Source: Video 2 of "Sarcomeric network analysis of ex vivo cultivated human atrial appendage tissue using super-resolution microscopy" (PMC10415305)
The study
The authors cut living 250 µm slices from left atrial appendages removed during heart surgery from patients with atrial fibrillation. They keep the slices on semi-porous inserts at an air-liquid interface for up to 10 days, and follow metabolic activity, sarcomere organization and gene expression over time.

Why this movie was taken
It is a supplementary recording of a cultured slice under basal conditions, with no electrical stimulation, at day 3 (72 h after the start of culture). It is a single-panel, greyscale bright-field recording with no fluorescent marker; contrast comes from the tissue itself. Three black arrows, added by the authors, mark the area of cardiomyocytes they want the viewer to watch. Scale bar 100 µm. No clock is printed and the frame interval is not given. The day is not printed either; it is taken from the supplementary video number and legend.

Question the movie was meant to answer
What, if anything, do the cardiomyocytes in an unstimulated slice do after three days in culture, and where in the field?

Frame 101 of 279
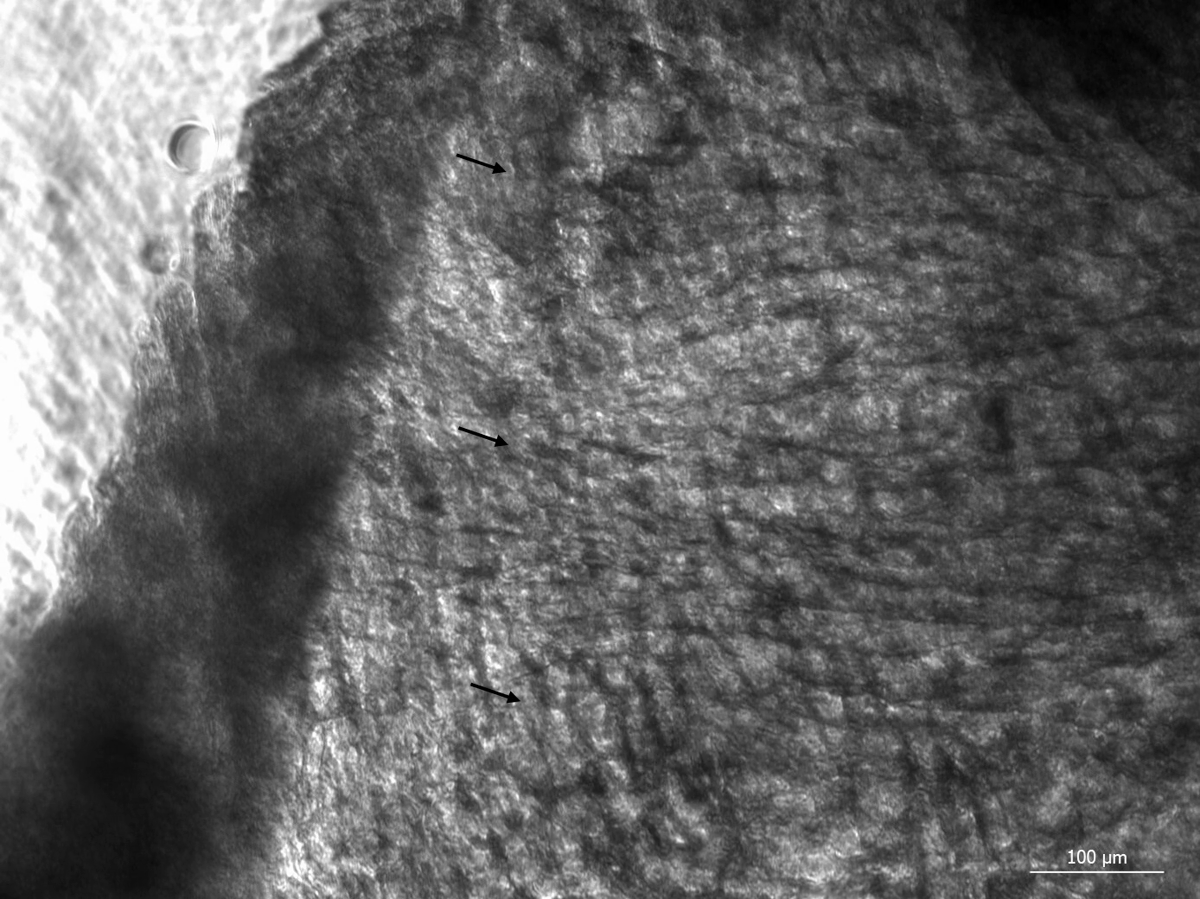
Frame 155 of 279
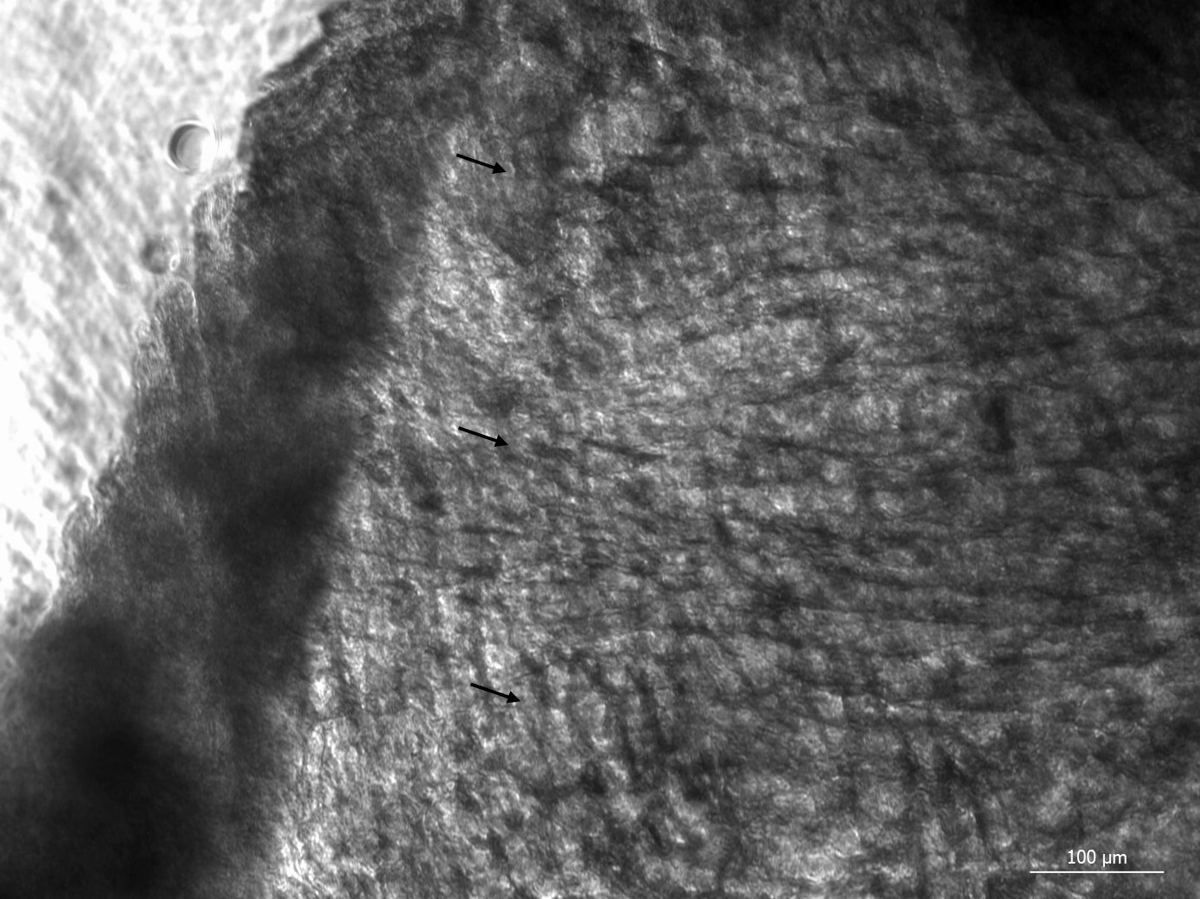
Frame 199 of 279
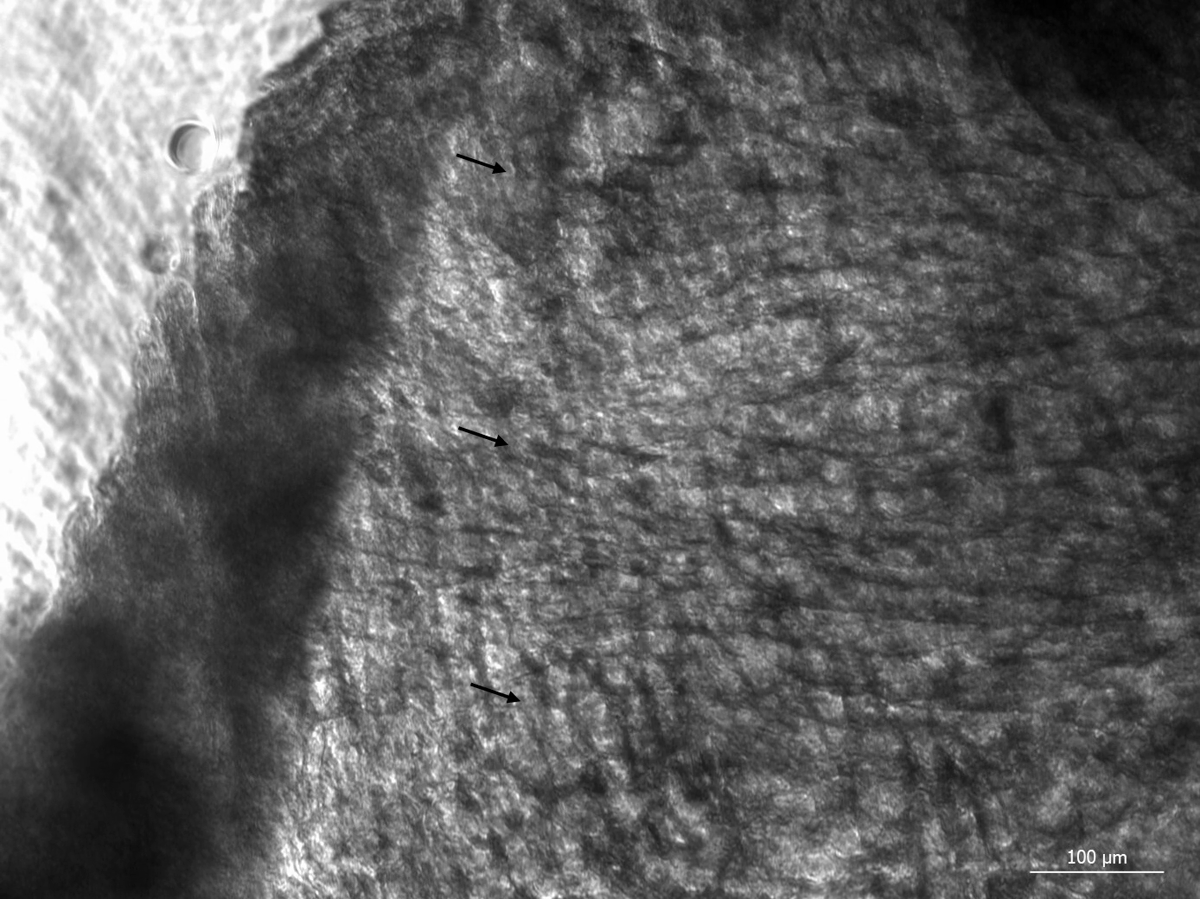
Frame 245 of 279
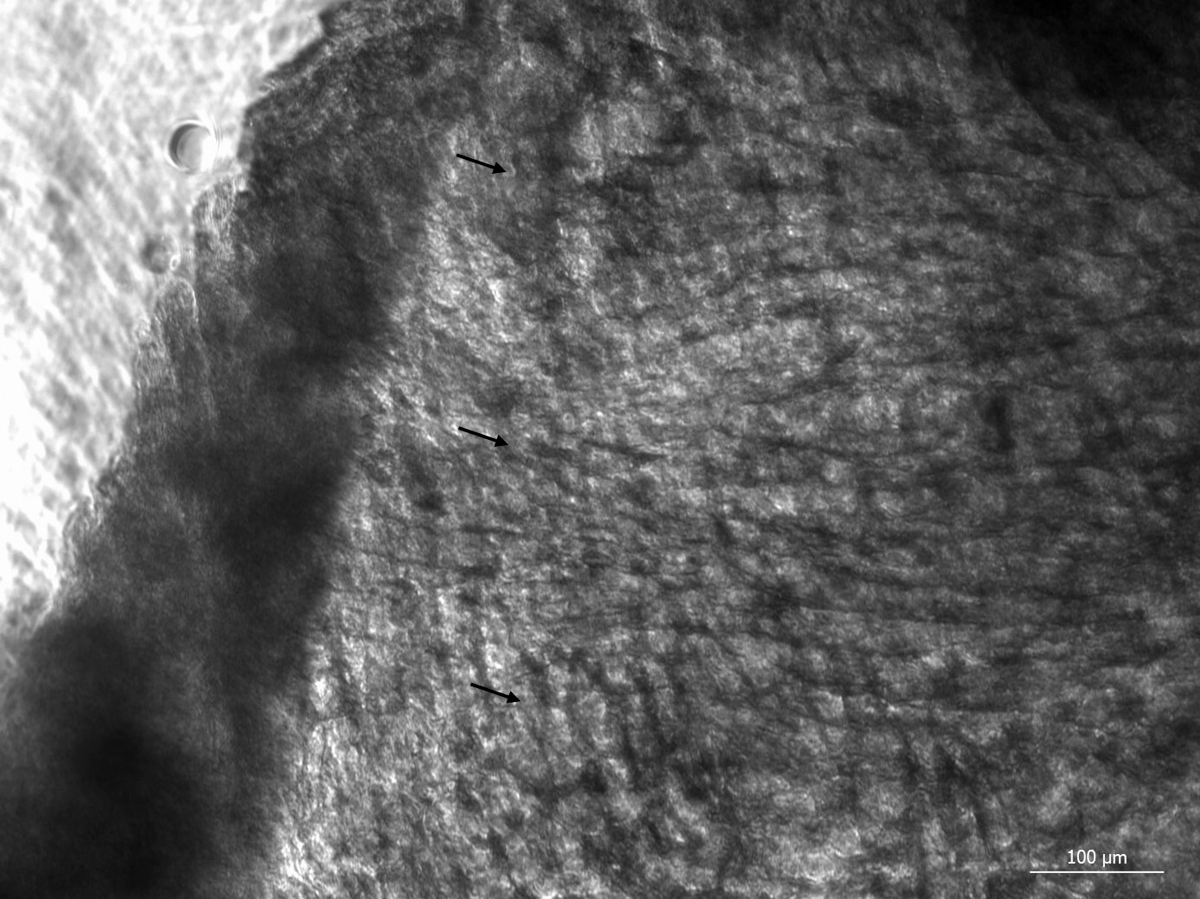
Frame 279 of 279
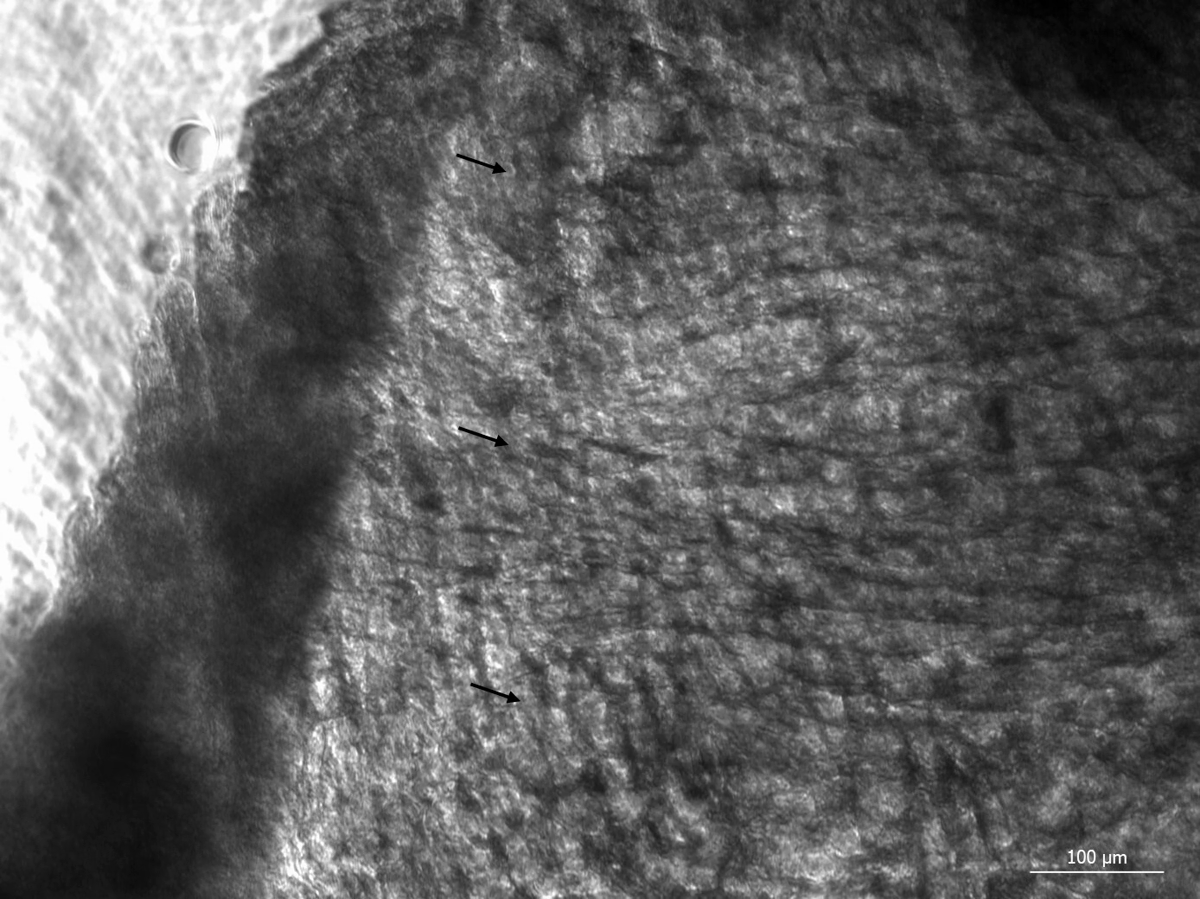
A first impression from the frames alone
Beat intervals may cluster near 5, 9-10 and 14 frames, as if a faster hidden trigger were conducted 2:1. The swing times in the notes (156, 166, 176, 181, 187, 197, 206, 215, 225, 239, 248, 256, 265, 276) give mostly 8-11 frame intervals, two short ones (5 and 6) and one of 14. The beat at 181 looks interpolated: 176 to 187 is 11 frames, so the main rhythm is barely reset. The 14-frame gap is about one and a half usual cycles. Intervals near one, two and three units of about 4.7 frames would fit a fast focus or small re-entry circuit whose impulses usually leave 2:1, sometimes 1:1 and once 3:1. Two competing sources are an alternative. Earlier intervals of 6-8 frames (116-136) do not fit simple multiples, the sample is small, and coarse frame sampling could create the clustering, so this is a hypothesis. The notes call the rhythm only irregular.

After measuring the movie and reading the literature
Irregular beats show no hidden faster trigger
The beating strip in this three-day-old slice of human heart tissue is irregular, but its 32 beat gaps do not fall on multiples of a hidden fast trigger; what causes the irregularity cannot be settled from this recording.

Not testable here: electrical conduction, exit block and true beat rate, because there is no voltage or calcium signal and no frame interval. This concerns one strip in one day-3 slice.

What is seen: the slice contracts in a strip running down the field, and the reader's timing was right for 14 of 14 swings. Those times are stretch of the strip's middle along its length; shortening falls between them. Which phase is active contraction is inferred, since fibre direction in the strip was not established.

The integer rule is not supported. A trigger every 4.7 frames passed on at 2:1, 1:1 or 3:1 should put intervals on multiples. The 13 chosen intervals lean that way, borderline with whole-frame times (p 0.04-0.06) and not beyond chance with sub-frame times (p 0.08-0.11). The 19 earlier intervals do not lean at all (p 0.87 or more), nor do all 32 (p about 0.3). Trigger-free copies of the trace cluster as strongly in 15% of cases. The test recovers simulated block unless jitter reaches about 0.8 frame, so a very noisy version is not excluded. Three results lean the other way: the borderline whole-frame score, weak 2:1 phase locking, which beat shape can produce, and one of four regions in S1 (p 0.04 uncorrected).

Cause is untested. Local strain shows a coherent centre with one contraction in nearly every gap (12-13 of 13), so the centre is itself irregular. The ends are loosely or inversely related to it. I favour partly out-of-step tissue added to an irregular centre (about 50%), but one irregular source with passive recoil at the ends is close behind (35%): bottom strain mirrors the centre (r -0.61). Faster beating at the ends, which I first believed, survives a noise-matched control only in row 4, and the window excess disappears with a strict threshold. Contraction in the long gap is ordinary in 5 of 7 central rows.

Both other movies are irregular too, but S3 tracks poorly. The paper reports contraction and calls it spontaneous electrical activity; none of its five figures or its supplement analyses rhythm. Fig 4 shows only a modest CX43 mRNA fall by D3, which does not favour simple uncoupling. Spontaneous contraction of human atrial slices is already described, and irregular contraction of human ventricular slices.

Verdict: beats real, clustering most likely chance in a short selected stretch, perhaps sharpened by whole-frame reading and compression. The hidden 2:1 trigger is unlikely, and little new remains.

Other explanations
1. One irregular source driving the whole strip, ends partly recoil: about 35%. For: 12-13 of 13 gaps contain a central contraction; bottom strain is inverse to the centre. Against: row 4 follows only loosely (r 0.34) and shows extra contractions.
2. Fast source at about 4.7 frames leaving 2:1, 1:1 or 3:1: about 4%. For: window R about 0.5; a 2-3% spectral bump at 0.20-0.21 per frame with weak 2:1 phase locking (0.37, null 95% 0.23); S1 bottom p 0.04. Against: fails over all 32 intervals; a non-sinusoidal beat also gives such a bump; 0 of 22 strip rows has a mean period near 4.7 (range 6.9-9.6). Jitter of 0.8 frame or more would hide it.
3. A loose, non-integer faster local source: about 10%, see novel case.
4. Measurement artefact: excluded for the motion, possible as a contributor to clustering. Brightness flickers every 4 frames exactly and jumps near frame 250, as video compression does; peak times modulo 4 are uneven (12,9,2,10; hand chi-square about 6.9, p about 0.08).

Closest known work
Nearest: PMC9985600 (passages opened): human atrial slices, some contracting spontaneously before pacing, attributed to automaticity or triggered activity. Same: tissue and spontaneous beating. Differs: no regional rhythm in the passages read. Left as new: only an unproven hint that one patch beats faster.
PMC13160974 (passages opened): irregular spontaneous contraction, including bigeminy, in human ventricular slices after catecholamines. Same: irregular human slice. Differs: ventricle, drug, whole-slice force.
PMC8105719 (passages opened): rat ventricular slices, calcium release events running along fibres without lateral spread. Same: local activity in slices. Differs: calcium imaging, injury.
PMC6895104 (passages opened): several contraction origins and independently beating regions in cultured cardiomyocyte tissue by image correlation. Same: type of map. Differs: not adult atrial slice.
PMC8178324 (passages opened): cell clusters beat more slowly than most of their constituent single cells. Same: fast units, slower whole. Differs: mouse primary and stem-cell clusters.
PMC8905341 (passages opened): cultured human atrial trabeculae; irregular spontaneous beating not described in the passages read.

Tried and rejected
My first argument that contraction inside the 14-frame gap shows it was 'not silent': withdrawn for most of the strip, because swings are lengthening peaks and one contraction between them is expected; 5 of 7 central rows have just one. My first claim that both ends beat faster: narrowed to row 4 after the noise and threshold tests. Global frame difference as beat signal: affected by compression flicker. Flicker as a clock: its period is exactly 4 frames and its phase jumps near frame 250, so it says nothing about camera timing. Impulse speed along the strip: event lags wander by up to 2-3 frames without consistent direction, so none is claimed. Displacement lag map: uninformative, mechanically shared.

